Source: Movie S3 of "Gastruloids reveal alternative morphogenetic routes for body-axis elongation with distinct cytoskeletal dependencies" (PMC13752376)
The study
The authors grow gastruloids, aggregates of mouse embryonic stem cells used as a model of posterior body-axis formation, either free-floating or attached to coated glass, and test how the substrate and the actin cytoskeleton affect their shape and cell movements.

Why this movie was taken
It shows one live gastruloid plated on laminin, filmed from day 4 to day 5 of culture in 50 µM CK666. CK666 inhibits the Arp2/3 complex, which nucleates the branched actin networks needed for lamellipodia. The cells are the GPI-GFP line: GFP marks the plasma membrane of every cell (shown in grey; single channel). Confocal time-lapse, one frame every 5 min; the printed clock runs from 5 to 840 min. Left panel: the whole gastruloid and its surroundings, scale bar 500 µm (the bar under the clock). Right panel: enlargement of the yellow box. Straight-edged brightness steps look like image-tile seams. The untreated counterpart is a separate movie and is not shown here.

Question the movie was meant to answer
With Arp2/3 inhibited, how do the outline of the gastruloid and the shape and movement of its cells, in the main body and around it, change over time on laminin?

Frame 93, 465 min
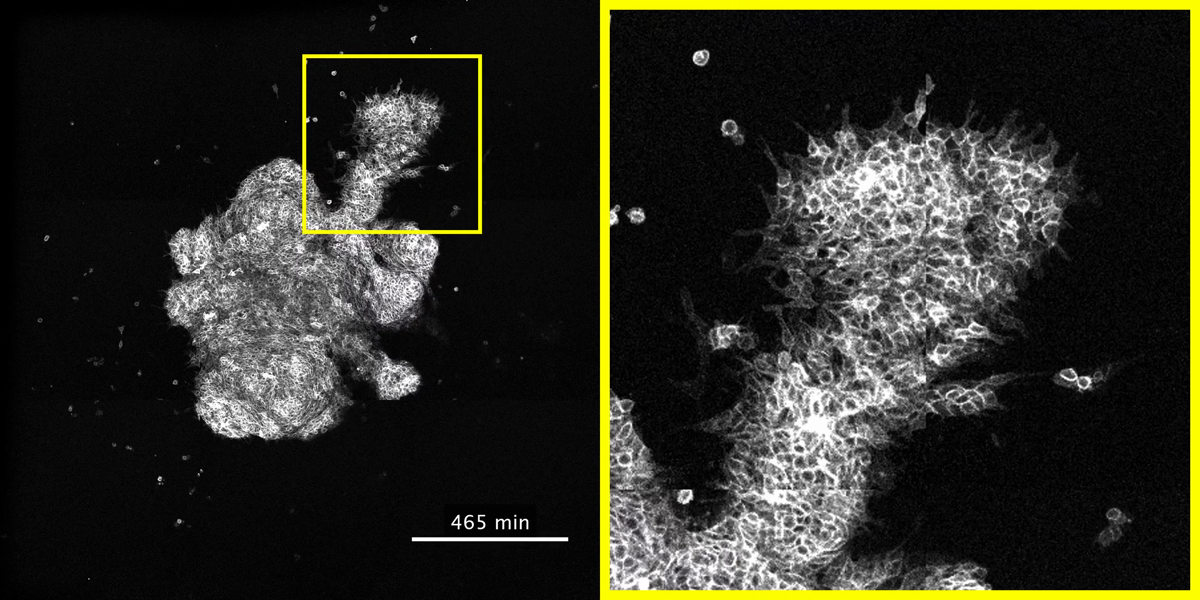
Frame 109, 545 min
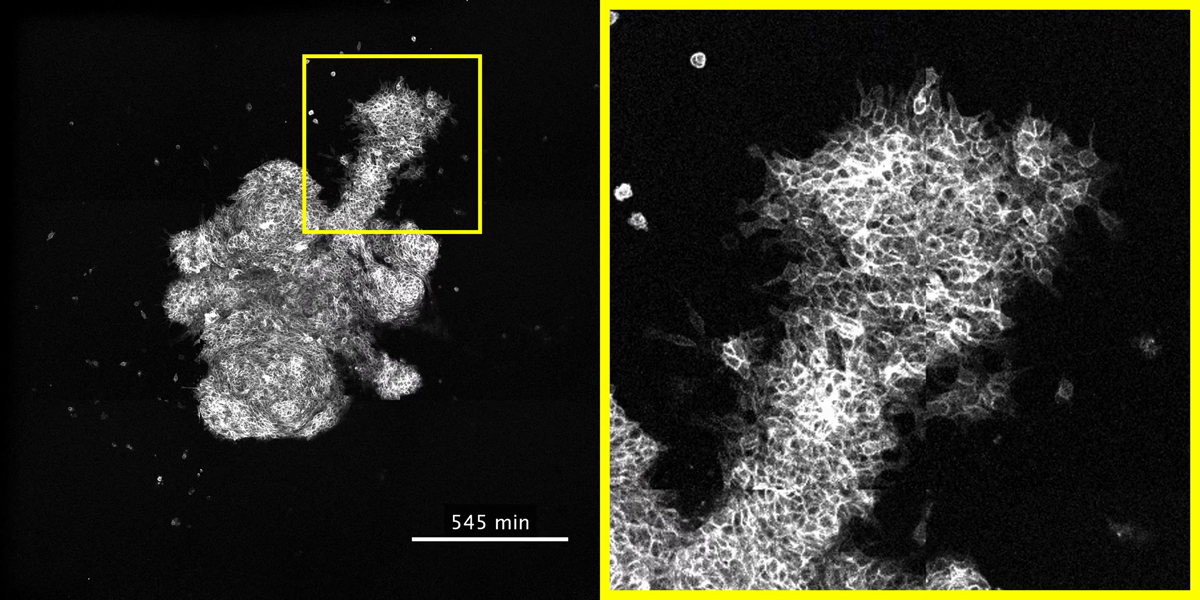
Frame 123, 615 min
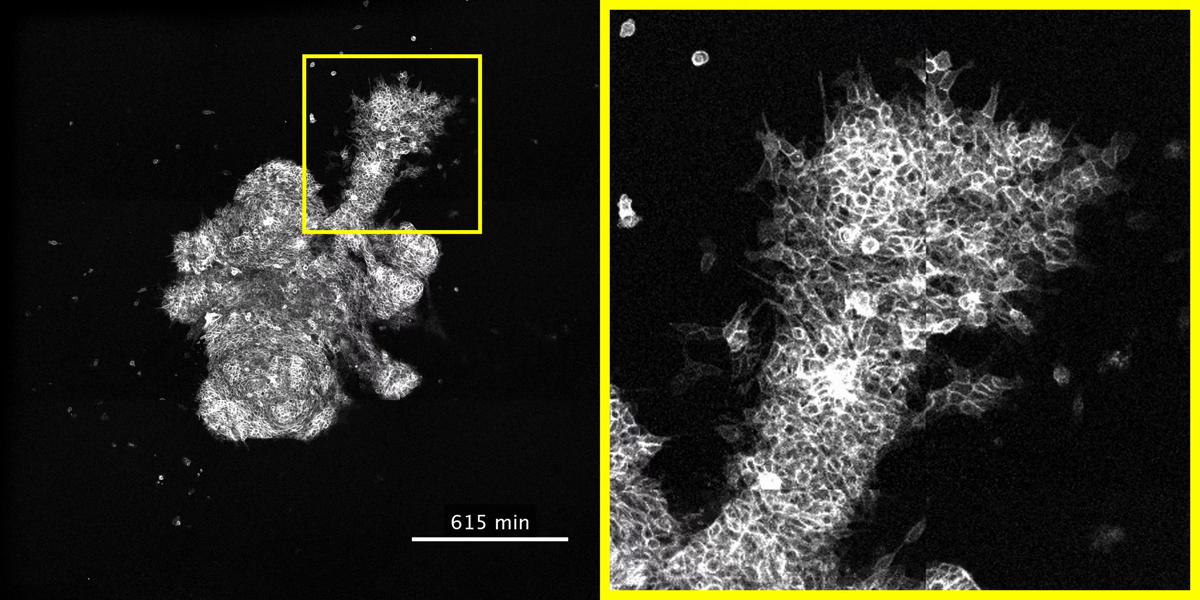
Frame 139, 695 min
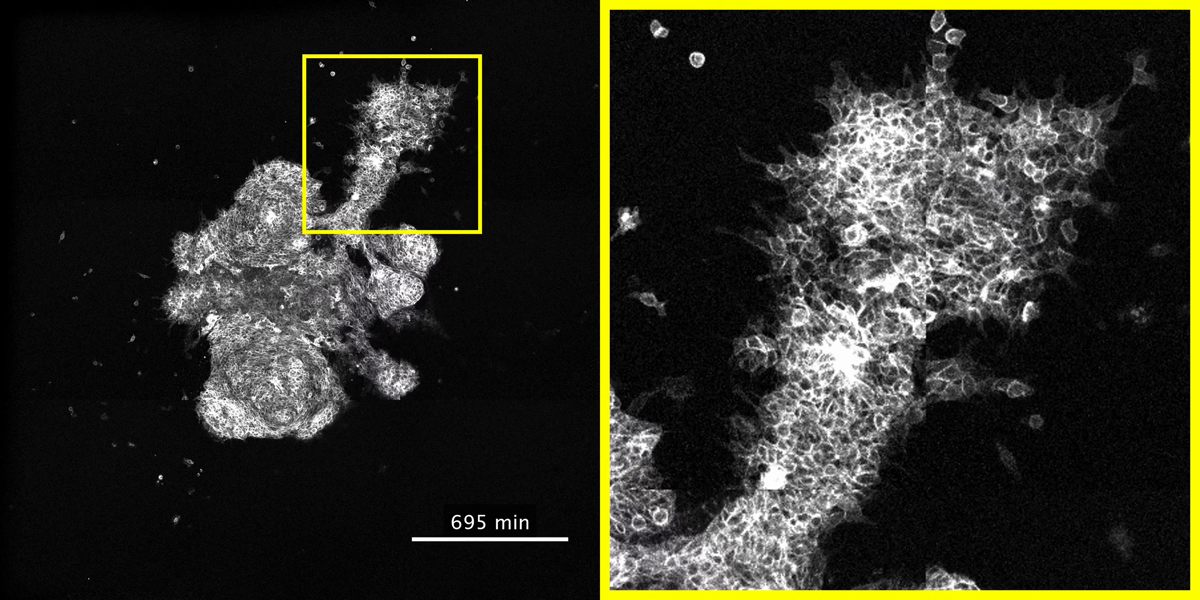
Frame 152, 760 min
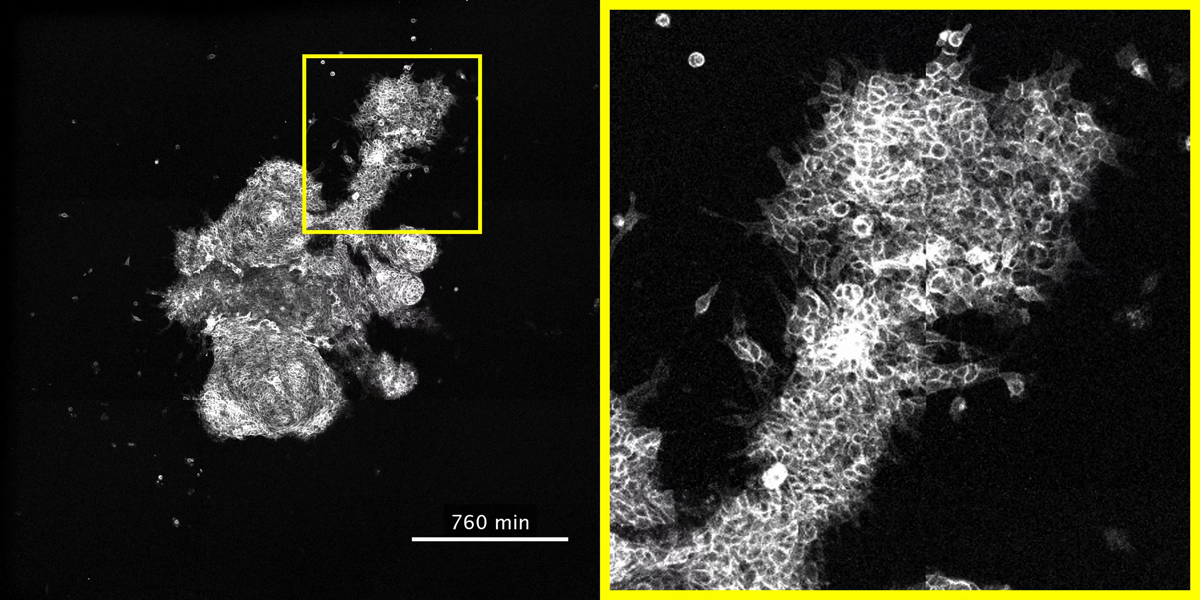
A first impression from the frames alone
Cells at the head-stalk junction lie across the tongue's long axis. Seen: from about 410 min many cells behind the head look elongated across the tongue, and by 740-765 min a bright transverse streak spans part of the junction. The tongue narrows here over the same hours. Established: mediolaterally elongated, intercalating cells drive convergent extension in several vertebrate tissues. Inference: this could be intercalation working with reduced branched actin. The main alternative is axial squeezing, because stalk tissue arrives faster than the front moves and would flatten cells against the slower head.

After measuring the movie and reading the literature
Slightly crosswise cells where the tongue's head shortens
In one drug-treated gastruloid, cells in the rear of the growing tongue's head lie slightly crosswise in a zone that shortens on average along the tongue, which argues against those cells lengthening the tongue by sliding between each other, although what makes them lie crosswise is untested.

Neighbour exchanges were not counted, and a test of whether cell orientation follows local strain came out negative (Spearman 0.18, p=0.10). The cause below is therefore an inference from one gastruloid.

The tongue has a broad head at its tip and a narrow stalk joining it to the main body. The first reader saw cells lying crosswise where these meet and suggested intercalation. I segmented cells in Movie S6, the same gastruloid at higher zoom, measuring position from a bright rosette that travels with the stalk.

A crosswise bias is there but slight. It is strongest in the rear of the head, 77-155 µm ahead of the rosette (Q = -0.142±0.020 in frames 82-110, -0.096±0.008 in frames 110-154), equal to about 1.1-1.2-fold flattening of synthetic cells. It is crosswise at 20 of 20 times there, in S3's own panel, by structure tensor and after image rotation. But weaker bias exists along the whole tongue, the neck itself is weak and diagonal, the bias precedes 410 min, similar order in other directions occurs in the main body, and this zone widens rather than narrows. The streak is a short cluster of bright cells.

The reader's test was that intercalation lengthens tissue where cells lie crosswise and squeezing shortens it. Velocimetry gives shortening of 0.083±0.017 per hour in frames 110-154, and separate feature tracking 0.051±0.016 per hour overall, at 13 of 20 times. Neither shows lateral convergence. That argues against intercalation lengthening this zone. Squeezing by tissue arriving faster than the head advances is my preferred cause, at about even odds. Velocimetry shows no shortening when the bias peaks, and lengthening earlier; the sign depends on the window chosen; the methods disagree on lateral spreading; and lateral spreading or older tissue order could also orient the cells.

Two untreated movies lack a consistent crosswise bias, apart from one early tip bin in S5. There is no second CK666 specimen, so no drug effect is claimed.

The paper already reports no significant oriented intercalation in streams and does not report cell-shape orientation. SI Figs. S9-S11 were opened; main-figure images were unavailable. Nearest opened work outside it is PMC10866519 and PMC7612712. What remains new is small: where weakly flattened cells lie relative to tissue shortening.

A better lead is the stalk, which lengthens at 18 of 20 times without its cells stretching along the axis. Rearrangement is one untested reading.

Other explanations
1. Mediolateral intercalation lengthening this zone: about 8%. For: transverse cells are its usual sign (established). Against: the zone shortens on average and does not converge laterally by either method, and widens. It could still act against a larger compression; exchanges were not counted.
2. Lateral spreading or pulling by the edges of the head: about 25%. For: widening and positive lateral strain by tracking, 14 of 20 start times; residual edge protrusions exist under CK666 (SI Fig. S9). Against: PIV lateral strain about zero; lamellipodia are reduced by CK666 (paper). It overlaps with squeezing and is not separated here.
3. Intrinsic, long-standing tissue order unrelated to flow: about 12%. For: bias present early, tongue-wide, and comparable order elsewhere; no Q-strain correlation. Against: its peak lies in the zone of shortening.
4. Imaging distortion or overlapping cells: about 5%. Analysis artefact is unlikely, but rotating a finished image cannot remove distortion made at acquisition. Main-body directions differ.
5. Oriented divisions: only 4 marked divisions in the rear head; not testable.

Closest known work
PMC13752376 (opened; source, nearest): same specimen and flow; already argues against oriented intercalation in streams. Left as new: the weak transverse cell shape and its place in the zone that shortens, N = 1.
PMC10866519 (opened, passages): free-floating gastruloid outlines fit a convergent-extension model by crawling; says resolving cell-shape changes would be informative. No substrate, no CK666, no measured cell orientation in the passages read.
PMC7612712 (opened, passages): zebrafish presomitic mesoderm lengthens by compaction with non-directional rearrangement. Same idea of tissue elongation without oriented intercalation, and nearest to the stalk reading; differs in system, and shows no crosswise cells in the passages read.
PMC4913901 (search opening only): model in which cells elongate along the converging axis.

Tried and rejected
- S6 as a replicate: same gastruloid.
- Unmasked PIV gave extreme values; seams masked and robust fits used. PIV did recover an imposed (-2, 3) px shift.
- A check failed for memory and a check printed nothing; both were rerun.
- Single-landmark proof of rear-head shortening: withdrawn as weak; replaced by 295 feature tracks.
- Claim that bias follows strain: withdrawn, no correlation.
- Division markers: first extraction failed. Later: S6 tongue mean cos2 to axis -0.05 (n=61), all S6 markers -0.02 (n=87), S5 about +0.2 (n=59-70). This does not reproduce the paper's stated direction of change, but it uses one fixed axis and fused triangle markers, so no claim is made against Fig. 3G.
- T1 counting was not attempted: cells overlap and neighbour lists would be unreliable.

